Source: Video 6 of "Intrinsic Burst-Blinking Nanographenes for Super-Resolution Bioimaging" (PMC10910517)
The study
The authors synthesise nanographene-based fluorescent dyes and test them for single-molecule localization microscopy (SMLM), a super-resolution method that depends on separating neighbouring dye molecules by their different on/off behaviour over time. One of these dyes, DBOV-OTEG, is a red-emitting nanographene core carrying hydrophilic tetraethylene glycol chains.

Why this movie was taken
It belongs to a series testing the dye under different conditions (air, and aqueous solutions from pH 1 to 13). This one is labelled pH 9. The sample is amyloid fibrils (Aβ1–42 peptide) in vitro, with no cells; DBOV-OTEG was attached by physisorption, with no imaging additive. Single greyscale panel, which appears to be the camera frames rather than a reconstructed image; bright signal is taken to be DBOV-OTEG fluorescence. 101 frames with a printed clock from 0.000 to 5.000 sec, which fits the stated 50 ms exposure. Scale bar 2 µm.

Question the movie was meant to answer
How does the fluorescence of DBOV-OTEG on amyloid fibrils behave over time, and where does it appear, in a pH 9 solution?

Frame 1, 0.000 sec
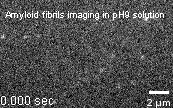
Amyloid fibrils here are assemblies of Aβ1–42 peptide, whose β-strands stack across the fibril axis into long cross-β filaments. In other studies these are roughly 10 nm wide and up to micrometres long, with grooves and hydrophobic patches running along their sides. DBOV-OTEG is held there by physisorption, probably through its flat aromatic core, while its glycol chains keep it compatible with water. At pH 9 the peptide should carry net negative charge, but the dye has no obvious charged group, so its binding may be little affected. Related nanographenes blink without additives, cycling between an emitting state and long-lived dark states. The test is whether that blinking persists in alkaline solution and whether successive flashes mark out fibrils.

At the start, few dye molecules are emitting detectably: a handful of faint, compact spots, some scattered and a few near one edge, barely clear the noise, and no continuous filament is visible. This sparseness suits localization, since neighbouring emitters rarely overlap. It fits most bound dye being dark, but sparse labelling or bleaching before recording would look the same. A single 50 ms exposure cannot show which spots blink, or whether they sit on fibrils or on the glass.

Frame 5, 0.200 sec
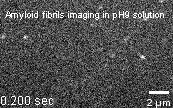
DBOV-OTEG emission is switching on and off at fixed sites within tenths of a second, the first sign in this movie that blinking persists at pH 9. The clearest site, toward the scale-bar side, is faint at the start, sinks into the noise for about two exposures, reappears at 0.150 sec and is brightest now. A neighbouring site flares in a single exposure and then dims but stays faintly visible. Recovery at the same place argues against permanent bleaching there and probably reflects one adsorbed dye leaving a dark state. Another dye binding nearby, or a different member of a small cluster lighting up, could look the same.

The emitters near the opposite edge persist with fluctuating brightness, while weak spots lower down are lost and a few appear elsewhere. Three edge sites lie roughly in a row about 3.5 µm long, perhaps along one fibril, but too few sites have flashed to trace it.

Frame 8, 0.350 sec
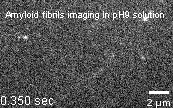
DBOV-OTEG molecules keep different on-times at separate sites, the independent switching that localization needs. On the side away from the scale bar, one site stays on for all four exposures, while the emitter nearest that edge fades into the noise by 0.300 sec. A new flash appears at 0.350 sec about 0.6 µm from the persistent site, roughly on the line between those two, which modestly favours a shared fibril. The site near the scale bar dims stepwise instead of vanishing. One dye would normally drop in one step, so this may be several dyes, or dark periods shorter than the 50 ms exposure averaged within each frame. Another site brightens sharply near the top.

At 0.250 sec, faint flashes form a slanting row nearly 5 µm long, and weak signal recurs along part of it through 0.350 sec. Dyes adsorbed along one fibril would probably give this pattern, but several spots barely exceed the noise, so chance alignment remains possible.

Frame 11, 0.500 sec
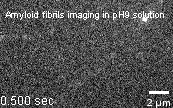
DBOV-OTEG at the persistent site away from the scale bar has emitted without a break since the start and now dims. It stays bright through 0.450 sec and then falls to a little over half its previous signal within one exposure, while remaining detectable. A partial loss fits one of several dyes at the site switching off, or one dye dark for part of the 50 ms exposure, better than complete entry into a dark state. The site near the scale bar also sinks almost to noise level, after dimming at 0.450 sec. The site near the top instead strengthens and is the brightest now, so the losses reflect independent switching and not a field-wide drop in emission.

Around the persistent site, its nearest neighbour fades after 0.350 sec, the emitter about 1.4 µm away on the opposite side stays weakly on and is a little stronger at 0.400 sec, and faint signal returns at the edge from 0.450 sec. These sites lie on nearly one line, almost 4 µm long, strengthening the case for dyes along a shared fibril. The slanting row remains only weakly supported.

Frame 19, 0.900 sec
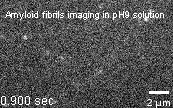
DBOV-OTEG at the persistent site away from the scale bar recovers from its dimming. It is back near its former level at 0.550 sec, one exposure after the drop, and then fluctuates without going dark. So quick a recovery at the same place argues against bleaching as the cause of that dip and favours a brief dark state in one dye, though rebinding or a second dye remains possible. Its neighbour 1.4 µm away stays weakly on through most of these exposures, so both are lasting emitters. The site toward the scale bar, active earlier, returns at 0.700 and 0.750 sec, then weakens by 0.900 sec, while the site near the top comes down from its peak.

The slanting row gains support: faint flashes retrace much of it at 0.550 and 0.750 sec, and a site toward its far end is compact at 0.800 and 0.850 sec, which fits dyes taking turns along one fibril. Weak flashes also recur between the persistent site and that row, but nothing joins them into a line, so they may be dye on the glass or on short fragments.

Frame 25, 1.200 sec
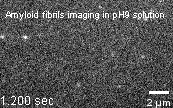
DBOV-OTEG now combines long emission at one site with brief, repeated flashes at others. The persistent site away from the scale bar stays on in all seven exposures and brightens from 1.000 sec. Its edge neighbour, about 2.3 µm away, is lost after 0.900 sec, then returns at 1.150 sec and is strong now. Weak signal recurs about 1.4 µm away on the opposite side, so the same line of sites is being revisited, probably dyes held along one fibril. The unbroken emission could be one dye with dark gaps too short for 50 ms, or several overlapping dyes.

Toward the scale bar, the site that flashed earlier falls to noise at 1.000 sec and emits again from 1.050 sec onward, while the site near the top strengthens at 1.000 sec and fades by 1.200 sec. Two flashes about 1 µm apart, clearest at 1.000 sec, appear to lie on the lower slanting row; one recurs now, alongside a faint spot near the row's other end. This favours a fibril again, but the signal remains sparse.

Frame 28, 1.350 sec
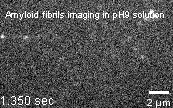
DBOV-OTEG emission shifts along the same line of sites, with each site following its own time course. The edge emitter brightens by 1.250 sec and stays strong, while the persistent site, after at least ten consecutive exposures, dims from 1.300 sec. Its neighbour about 1.5 µm away on the opposite side flickers faintly at 1.250 sec, shows as a compact spot at 1.300 sec and is nearly lost now. This renewed turn-taking strengthens the case for dyes held along one fibril. Partial dimming without full loss fits either several dyes or dark gaps shorter than an exposure.

The strongest emission is now in the corner above the scale bar, where at least two closely spaced sites flash from 1.250 sec; the caption overlaps them, so their number is uncertain. Between there and the recurring site nearer the scale bar, faint spots now suggest a bent path, possibly another fibril but barely above noise. The lower slanting row falls quiet again after weak flashes at 1.300 sec.

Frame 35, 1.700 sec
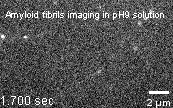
DBOV-OTEG emission leaves the corner above the scale bar and spreads to weaker sites that light up in turn. The corner site weakens at 1.400 sec and is mostly lost under the caption by 1.450 sec. A site about 2.6 µm away then flashes, and two sites about 1.1 µm apart are clearest at 1.550 sec. One of that pair is the recurring site near the scale bar, on since 1.050 sec; it is lost by now, while another flash appears nearer the corner.

These positions refine my earlier bent path. The corner, the flash 2.6 µm away, a faint recurring site and the current flash on the lower slanting row lie on nearly one line, about 7.5 µm long. The pair lies to one side of it, so it may mark a separate short fibril or a branch, though several sites barely exceed noise.

The persistent site recovers from its dimming by 1.400 sec, then weakens again from 1.550 sec without going dark, while the edge emitter stays strong throughout and brightens at 1.650 sec. The earlier dimming was therefore not permanent bleaching of all the dye there.

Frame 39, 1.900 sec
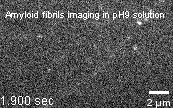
DBOV-OTEG emission passes from the two long-lived emitters to a neighbour on the same line. The edge emitter is strong at 1.750 sec and lost in the next exposure. The persistent site dims sharply at 1.800 sec, stays weak but compact at 1.850 sec, and is now at noise level. A site about 1.4 µm beyond it, where flashes have recurred, then lights up. This repeat visit supports dyes held along one fibril. Whether the two losses are dark states, bleaching or desorption depends on recovery.

The site below the corner brightens at 1.750 sec, almost vanishes at 1.800 sec and is the brightest now, which probably reflects blinking. The remaining member of the pair weakens until 1.850 sec and then recovers, so this is not a lasting field-wide loss. On the lower slanting row, emission at 1.800 sec stretches roughly 1 µm along the row before fading. Adjacent dyes on one fibril could do this, as could one dye sliding, but the signal is weak.

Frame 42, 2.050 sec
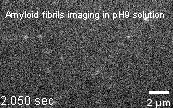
DBOV-OTEG at the persistent site away from the scale bar recovers after about three exposures in the noise, re-emerging at 2.050 sec. Its earlier loss was therefore not permanent bleaching of all dye there; a dark state fits best, though rebinding remains possible. The neighbour 1.4 µm away, weak at 1.950 sec, is faintly visible at the same time, so these are separate emitters and not one dye hopping between positions. The edge emitter has not clearly returned.

Toward the scale bar, the bright site below the corner drops to near the noise by 1.950 sec and the remaining pair member is lost. The corner emitter, about 0.7 µm from the first of these, strengthens from 2.000 sec. A site 2.6 µm from the corner emits in all three exposures, and a flash reappears on the lower slanting row at 2.050 sec. Both lie on the proposed 7.5 µm path, supporting dyes taking turns along one fibril. Between the persistent site and that row, two weak sites about 1.7 µm apart emit as well, but no signal joins them to either line, so they may be dye on the glass or on short fragments.

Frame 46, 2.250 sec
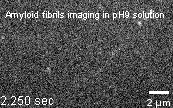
DBOV-OTEG at the edge site returns from a long dark period, settling a loss I left open. Lost at 1.800 sec, it is faint at 2.150 sec and compact from 2.200 sec, so its dye was not all bleached; a dark state fits best, though rebinding remains possible. Meanwhile, the persistent site weakens to noise, and its neighbour 1.4 µm away stays detectable through 2.200 sec before being lost.

The proposed 7.5 µm path gains its best support yet. At 2.150 sec, weak emission appears at several positions along it, including a faint streak where it meets the lower slanting row, and parts recur through 2.250 sec. Several dyes emitting dimly along one fibril would probably look like this, though the signal barely exceeds noise. The corner emitter fades after 2.100 sec, and the site below it flashes brightly now, having been lost by 1.950 sec.

A site about 4 µm from the persistent one, faint earlier, also strengthens now. It lies off the proposed paths, so it may mark another fibril or dye on the glass.

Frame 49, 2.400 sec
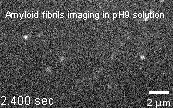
DBOV-OTEG at the persistent site away from the scale bar completes another dark-to-bright cycle. It is at noise level at 2.250 sec, weak at 2.300 sec, then strong and compact for two exposures. Its neighbour 1.4 µm away also returns faintly, while the edge emitter drops out after 2.250 sec. Repeated recovery without additives fits reversible blinking better than bleaching, though dye exchange with solution remains possible.

The recurring site near the scale bar, about 4 µm below the corner emitter, switches on sharply now after about 0.7 s spent mostly near the noise. It is the place that flashed at 0.200 and 0.700 sec and formed one of the pair at 1.550 sec, so dye there was not bleached; a dark state or rebinding could explain the gap.

The off-path site about 4 µm from the persistent one peaks at 2.300 sec, then fades but stays detectable, and another, about 3.6 µm farther on, is clear only at 2.350 sec. Such a single-exposure flash could be a brief blink or transient dye contact with fibril or glass.

Near the caption, the site below the corner fades as the corner emitter strengthens, so the two switch separately. A faint streak near the lower slanting row at 2.350 sec adds only slight support for a fibril there.

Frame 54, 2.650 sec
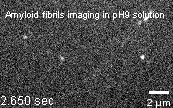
DBOV-OTEG at the site about 4 µm below the corner emitter holds in its bright state, on in all six exposures and the strongest spot from 2.450 sec. Momentary contact with the surface is therefore unlikely; probably dye stays adsorbed there, on a fibril or on glass, and it now emits longer and more steadily than during its earlier flashes.

The persistent site drops by more than half at 2.500 sec, then recovers partly and holds. Two sites, each about 4 µm from it and 1.7 µm apart, diverge: one stays on and sharpens, while the other fades toward noise by 2.600 sec. With some dyes brightening as others dim, this fits independent switching.

The lower slanting row lights up again, as faint spots at 2.500 sec and a weak streak roughly 1.6 µm long at 2.550 sec, supporting several dyes along one fibril. The site below the corner then flashes at 2.600 sec and fades, while the corner emitter, dimmer beforehand, strengthens and remains on.

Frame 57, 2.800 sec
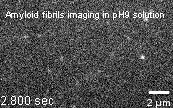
DBOV-OTEG emission weakens at several bright sites while dimmer dyes retrace proposed fibrils. The strongest emitter, 4 µm below the corner one, has stayed on for nine exposures but is less intense from 2.750 sec. The site below the corner is lost by then. The persistent site also dims, while its neighbour 1.4 µm away appears faintly at 2.700 sec and recurs now, supporting their shared line.

The 7.5 µm path gains clearer support. A recurring site 2.6 µm from the corner sharpens now, another flashes about 5 µm from the corner at 2.750 sec, and faint spots recur about 7 µm away, where the path meets the lower slanting row. These positions fall almost exactly on one line, as dyes along one straight fibril probably would, though most barely exceed noise.

Of the two sites 1.7 µm apart, the one that had stayed on fades, while the one lost by 2.600 sec returns weakly, so its loss was probably a dark state; rebinding remains possible.

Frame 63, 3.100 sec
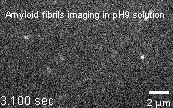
DBOV-OTEG combines sustained emission at one site with a single-exposure flash at another. The site 4 µm below the corner emitter has now been detectable for 15 consecutive exposures, about 0.75 s. Its signal slips by roughly a fifth by 3.000 sec and is strong and compact again now, so its earlier weakening was not the start of permanent bleaching. A brief dark gap within an exposure could explain the dip, as could several dyes sharing the site.

Below the corner, the recurring site flashes brightly at 2.850 sec and is gone by 2.900 sec, while the corner emitter stays on and weakens slightly later. The persistent site strengthens by 2.950 sec, dims at 3.000 sec and recovers now.

The 7.5 µm path is revisited at two positions: a short streak about 7 µm from the corner at 2.850 sec, then weak emission about 5 µm away at 3.000 and 3.050 sec. Dyes taking turns along one fibril fit this. The two sites 1.7 µm apart are both faintly on now, confirming separate, recurring emitters.

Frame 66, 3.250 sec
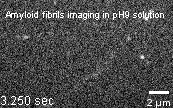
DBOV-OTEG now lights three stretches of the proposed 7.5 µm path in the same exposure. At 3.250 sec, a compact site 2.6 µm from the corner emitter, on since 3.200 sec, coincides with weak signal about 5 µm away and a streak roughly 1.5 µm long where the path meets the lower slanting row. Part of that streak is also visible at 3.150 sec and lost at 3.200 sec, when a spot flashes near the row's far end. Several dyes held along touching or crossing fibrils would probably produce this, although the streak barely exceeds noise.

The site 4 µm below the corner emitter stays on, now for 18 exposures (0.9 s). In contrast, the two sites 1.7 µm apart fade together and are lost by 3.200 sec, which may be chance. The persistent site dims at 3.200 sec and recovers, and a faint neighbour about 0.8 µm toward the edge flashes with it. The corner emitter stays on throughout, so emission continues to redistribute between sites rather than fade across the field.

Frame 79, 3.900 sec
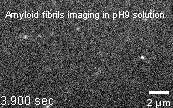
DBOV-OTEG emission extends two of the proposed lines. At 3.350 sec, a faint broken streak traces more than 4 µm of the lower slanting row. A new edge site is then on from 3.750 sec to now, almost exactly on the row's extension, which would make it about 6 µm long. Several dyes adsorbed along one fibril would probably give this pattern. Another edge site, on from 3.450 to 3.750 sec, lies off that line.

The persistent site dims from 3.600 sec while its neighbour 1.4 µm away brightens, then recovers by 3.850 sec. About 5.3 µm from it, a site seen briefly at 3.350 sec flashes brightly at 3.850 sec and is weaker now, with a faint spot about 2.7 µm away. Together they suggest that this fibril continues along a gentle curve.

On the 7.5 µm path, the site 2.6 µm from the corner re-emits sharply at 3.700 sec, followed by a flash about 5 µm from the corner at 3.800 sec while the corner emitter is low.

The site 4 µm below the corner emitter stays on throughout, apart from some dimming at 3.600 sec, so its dye remains adsorbed and resists bleaching.

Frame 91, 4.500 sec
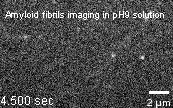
DBOV-OTEG lights the middle of the proposed 7.5 µm path more strongly than at any time before. The site about 5 µm from the corner emitter, weak until 4.400 sec, strengthens at 4.450 sec and is now a bright compact spot, while a faint smear about 3 µm from the corner lies on the same line. Recurrence there makes a chance landing unlikely and favours dye held on a fibril and leaving a dark state, though fresh dye binding remains possible.

The lower slanting row is active beforehand: a weak streak appears at 4.000 sec, and one position on it flashes at 4.150 sec and stays weakly on until 4.450 sec, with fainter signal about 2.5 µm away. The edge site on the row's extension weakens from 4.000 sec and is lost by 4.100 sec, so that extension stays tentative.

The persistent site remains on, then dims now. The emitter 5.3 µm from it flickers in almost every exposure, brightest at 4.250 sec and strong again at 4.400 sec, when faint spots dot the gap, strengthening the case for a gently curved fibril. The site 4 µm below the corner emitter is on in every exposure.

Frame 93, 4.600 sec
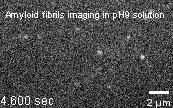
DBOV-OTEG emission at the middle of the 7.5 µm path shuts down while dye elsewhere switches on. The site about 5 µm from the corner emitter weakens at 4.550 sec and is lost now. This bright period was therefore short, ended by a dark state, bleaching or desorption. The site nearer the corner, about 2.6 µm from it, sharpens in its place, again fitting dyes taking turns along one fibril.

A broader, slightly elongated flash also appears now, 1.4 µm from the lost site and off the line. It may be two adjacent dyes or dye moving during the exposure; a hop from the lost site is possible, but independent switching is simpler. Another off-path site, on since 4.550 sec, persists.

Faint signal returns at two positions on the lower slanting row, about 2.7 µm apart. The persistent site recovers by 4.550 sec, and the site 4 µm below the corner stays on throughout.

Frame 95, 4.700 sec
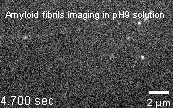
DBOV-OTEG lights most of the proposed 7.5 µm path dimly at 4.650 sec, then concentrates its emission near the corner. In that exposure the corner emitter is on, and weak signal lies about 2.6, 3.6, 5 and 7 µm from it, nearly on one line. Several dyes emitting briefly along one fibril would probably give this pattern, strengthening the case for that path, though all but the corner signal barely exceed noise.

The site about 5 µm from the corner is faintly back one exposure after its loss and remains so now, favouring a dark state over bleaching, although rebinding or a neighbouring dye remains possible. The broad flash beside it lasts one exposure, fitting a brief blink or transient contact. The off-path site also goes dark.

The site below the corner now flashes brightly with the corner emitter still faintly visible, confirming separate dyes. The persistent site sharpens, then weakens slightly, while the site 4 µm below the corner stays on.

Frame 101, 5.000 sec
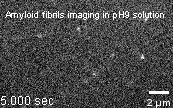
DBOV-OTEG at pH 9 is still blinking as the recording ends, and dim emission now links two of the proposed paths. At 4.900 sec, faint spots run almost continuously for about 10 µm, from the site 2.6 µm below the corner emitter through the bend and along the lower slanting row. I treated these as touching or crossing fibrils, but one long, bent fibril is at least equally possible. The spots barely exceed noise, yet at 4.950 and 5.000 sec dye flashes again near the bend and 5 µm from the corner.

The persistent site goes dark after 4.700 sec and has not clearly recovered, so bleaching or desorption there stays open. Its neighbour 1.4 µm away takes over, and the emitter 5.3 µm away flashes at 4.750 sec and again now, fitting dyes along the curved fibril.

The site 4 µm below the corner stays on, about 2.6 s after its last long dark period ended. Such steady emission, from a resistant dye or a cluster, is less useful for SMLM than the sparse blinking that outlines fibrils.

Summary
DBOV-OTEG, physisorbed on Aβ1–42 fibrils, probably through its aromatic core, emits in separate, recurring bursts at fixed sites. Blinking was evident by 0.200 sec and continued to 5.000 sec without an imaging additive. Sites differed widely. The persistent site was detectable in about nine exposures out of ten, with full dark gaps such as 1.900 to 2.050 sec, and had not clearly returned after 4.700 sec. The edge emitter was on in about a third of exposures, and the site 5.3 µm from the persistent one in about a quarter. The site 4 µm below the corner emitter flashed repeatedly until 1.650 sec, stayed mostly near noise until 2.400 sec and was then on in every exposure.

Most single exposures show only scattered spots, but averaging all 101 turns them into lines: one from the corner through a gentle bend and along the lower row, at least 11 µm long; a second, gently curved line of about 11 µm through the edge, persistent and neighbouring sites; and a short line of about 2 µm carrying the steady emitter. Emission redistributed between sites with no decline in the number of spots, while the diffuse background fell by roughly a tenth.

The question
The movie answers the question in large part. Sparse sites switch independently at pH 9, as the persistent site shows by being on at 1.200 and 3.250 sec but dark at 2.250 and 5.000 sec. Emission lies mainly along narrow lines, as dyes on fibrils would give: a streak at 3.250 sec, a nearly continuous row at 4.900 sec, and continuous lines in the average. No independent label shows the fibrils, and several off-line sites could be dye on glass or on short fragments. Five seconds of one field cannot establish pH independence, photon yield, localization precision or long-term bleaching, or separate dark-state recovery from rebinding. In a related nanographene, DBOV-Mes, the off state was assigned to a radical cation that can regain its electron (PMC11794581); whether that happens here is unknown.

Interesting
1. One site emits without a break for 2.6 s after 2.400 sec while others flash briefly. A related nanographene, N-DBOV, blinks on for about 0.1 s with a duty cycle near one in a thousand (PMC8283754), so a site lit this long probably holds several dyes, though a protective binding pocket could also explain it. I am confident of the difference, not its cause. Photon antibunching, stepwise bleaching and lifetime measurements would test it.

2. Certain fibril positions are revisited: the site 5 µm from the corner shows signal, often faint, at 0.000, 1.200, 3.250 and 5.000 sec. Fibril ends, defects or attached oligomers might bind dye better, or one dye may simply recover. Confidence in recurrence is high; in preferred binding, low. Longer recordings with dye washout or varied dye concentration, plus correlative AFM, would separate these.

3. The 7.5 µm path and the lower row meet at a bend, lit nearly continuously at 4.900 sec. In the average neither continues straight past the bend, which favours one bent fibril, or two meeting end to end, over two crossing. The short line beside it does not visibly join it, so a branch is unsupported, although new Aβ42 aggregates can nucleate on fibril surfaces (PMC10288637). Confidence in the bend is high, in a single fibril moderate. A reconstruction from thousands of frames, correlated with AFM or electron microscopy, would decide.

